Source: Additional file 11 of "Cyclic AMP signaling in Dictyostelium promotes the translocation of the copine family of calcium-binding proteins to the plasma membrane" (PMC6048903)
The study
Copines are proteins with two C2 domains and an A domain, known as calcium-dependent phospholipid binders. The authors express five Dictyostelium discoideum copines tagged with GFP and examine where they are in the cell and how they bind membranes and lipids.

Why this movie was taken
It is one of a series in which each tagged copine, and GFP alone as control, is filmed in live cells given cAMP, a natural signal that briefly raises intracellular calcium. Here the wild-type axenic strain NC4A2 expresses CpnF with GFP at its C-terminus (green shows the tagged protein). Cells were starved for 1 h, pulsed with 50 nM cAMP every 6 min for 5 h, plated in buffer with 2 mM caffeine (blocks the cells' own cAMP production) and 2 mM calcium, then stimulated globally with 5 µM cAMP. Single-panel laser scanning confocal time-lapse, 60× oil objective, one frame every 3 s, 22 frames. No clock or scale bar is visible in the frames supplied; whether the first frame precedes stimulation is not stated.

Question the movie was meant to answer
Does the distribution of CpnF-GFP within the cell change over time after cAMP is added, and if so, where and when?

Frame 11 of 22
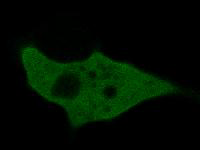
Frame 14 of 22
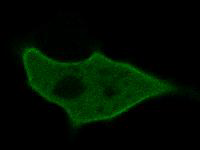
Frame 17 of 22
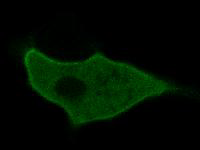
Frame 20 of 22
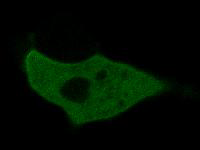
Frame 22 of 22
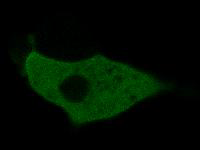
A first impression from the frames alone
CpnF docks once at the plasma membrane and fully reverses within about 20-25 s. Seen: CpnF-GFP is cytosolic through frame 11, an edge begins at frame 12, a near-continuous rim is present at frames 14-16, it fades over frames 17-20, and the cytosol is even again by 21-22. The cytosol dims while the rim is bright and recovers as it fades, so the same pool probably moves out and back. Background: copines are calcium-dependent lipid binders. Inference: a calcium transient drives docking and its fall releases the protein, although the cAMP is not withdrawn, which would mean the signal adapts.

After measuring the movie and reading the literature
CpnF briefly docks at the cell edge
In both filmed cells carrying tagged CpnF, the protein moves once from the cell interior to the outer membrane after cAMP and then returns, an event that the authors themselves show and time; what drives it was not tested in the movies.

No movie opened here tests the cause: there is no calcium sensor, no buffer-only addition and no membrane marker, and strict conservation of the protein pool, which could be tested, did not come out clean.

What is seen is real. CpnF-GFP lies evenly in the cytosol for eleven frames, with a rim-to-cytosol ratio of 1.076 and SD 0.011. The ratio then rises to 1.49 at frame 14 and returns to 1.07-1.08 by frames 21-22. About 90% of the outline is bright at the peak, all four quadrants respond within frames 14-15, and the curve survives three other masks. The cytosol falls from 60 to 51 grey levels and recovers. The rim is visible for about 24-27 s.

CpnF docks in 2 of 2 cells filmed, one per tag position; GFP-CpnF swings from 1.03 to 2.02 and back. CpnE-GFP also does so clearly. CpnB-GFP is equivocal because its rim ratio is raised from the start, and CpnA-GFP cannot be scored. The one GFP-alone cell stays between 0.93 and 1.08 across masks. A large dark compartment enters the section before the rim and stays, so focus is a poor explanation.

Exchange between cytosol and membrane is therefore the best reading, but the budgets do not close: in the main movie the interior loses more than the edge gains, and in GFP-CpnF the reverse.

The first reader's cause is only partly supported. A calcium transient does follow cAMP, and its return towards baseline within 50 s overlaps the fall seen here. However, CpnF lacks all four calcium aspartates of its first C2 domain and one of its second, pellets with membranes in EGTA under every condition tried, and responds to ionophore only slowly. Its half rise near 35 s follows the reported calcium peak at 6.5-15 s, though time zero is loose. A later lipid or partner change fits at least as well; this is inference, and the authors propose it. Adaptation to lasting cAMP is not shown, since cAMP was not measured.

The paper's title is this finding. Fig. 3 prints this very cell at 0, 39 and 60 s, Fig. 4 plots on and off times and magnitude, and the text says the copines go 'back to the cytosol'. This cell is later and briefer than their mean, which one cell cannot make a finding. The nearest other paper opened reports brief CpnA docking in 2005, not induced by cAMP.

Verdict: confirmed, repeated for CpnF, and already the paper's main result.

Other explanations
1. Direct calcium docking through the C2 domains, about 35%. Untested here. For: calcium rises transiently after cAMP (PMC13696953: peak about 12 s, towards baseline within 50 s; that return overlaps the fall seen here, so timing does not exclude calcium); ionophore with calcium moves CpnF to membranes and EGTA prevents it. Against: CpnF lacks all four calcium aspartates in the first C2 domain and one in the second; 88-98% pellets in EGTA, also with EGTA before disruption, 10 mM EGTA or Latrunculin A, although pellets include organelles and nuclei; ionophore needs 5 mM calcium and 7-8 min; half rise near 35 s follows the calcium peak.
2. A later step downstream of cAMP, such as a lipid change, CpnF modification or a partner protein, about 55%, with or without calcium upstream. Untested. For: proposed by the authors; CpnC and CpnF, both late, bind PI(4)P but not PS. Against: no lipid sensor; CpnF's lipid result is a dot blot.
3. Focus, rounding or volume effect, about 3%. For: area and in-plane sum drift down, and the plane shifts in frames 7-11. Against: the drift is not reversed with the rim, all 4 quadrants respond together, GFP alone flat.
4. Laser or addition disturbance, about 7%. For: no mock addition filmed. Against: GFP alone flat; copine-specific timing in Fig. 4.
Rivals 1 and 2 are causes of the docking; 3 and 4 would replace it or its cAMP trigger.

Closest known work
Nearest: PMC6048903 (source, opened): same cell, same event, same reversal, with timing in more cells; no calcium sensor. What is left as new: only a frame-by-frame curve for this cell. PMC1327671 (opened, passages): GFP-CpnA goes transiently to plasma membrane and vacuoles in a few starved cells, about 1-10 s and often repeatedly; global cAMP did not induce it. Differs in protein, trigger and vacuole labelling. PMC13696953 (opened, passages): cAMP-induced calcium transient by GCaMP3; candidate trigger, no copine in the passages read. PMC12887596 (not opened; abstract): GFP-CpnE on retraction fibres and migrasomes; different question.

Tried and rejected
Saturation and repeated frames as sources of the rim: rejected. Mask choice: three fixed thresholds give the same curve. Local edge effect: 4 of 4 quadrants respond. Focus shift: the dark compartment enters before the rim and remains. General edge effect: GFP alone is flat under a measure that does detect GFP-CpnF and CpnE-GFP. Strict pool conservation: not established in either CpnF movie. CpnB-GFP as a clear repeat: withdrawn, since its baseline is already high. CpnA-GFP as a repeat: unscorable.

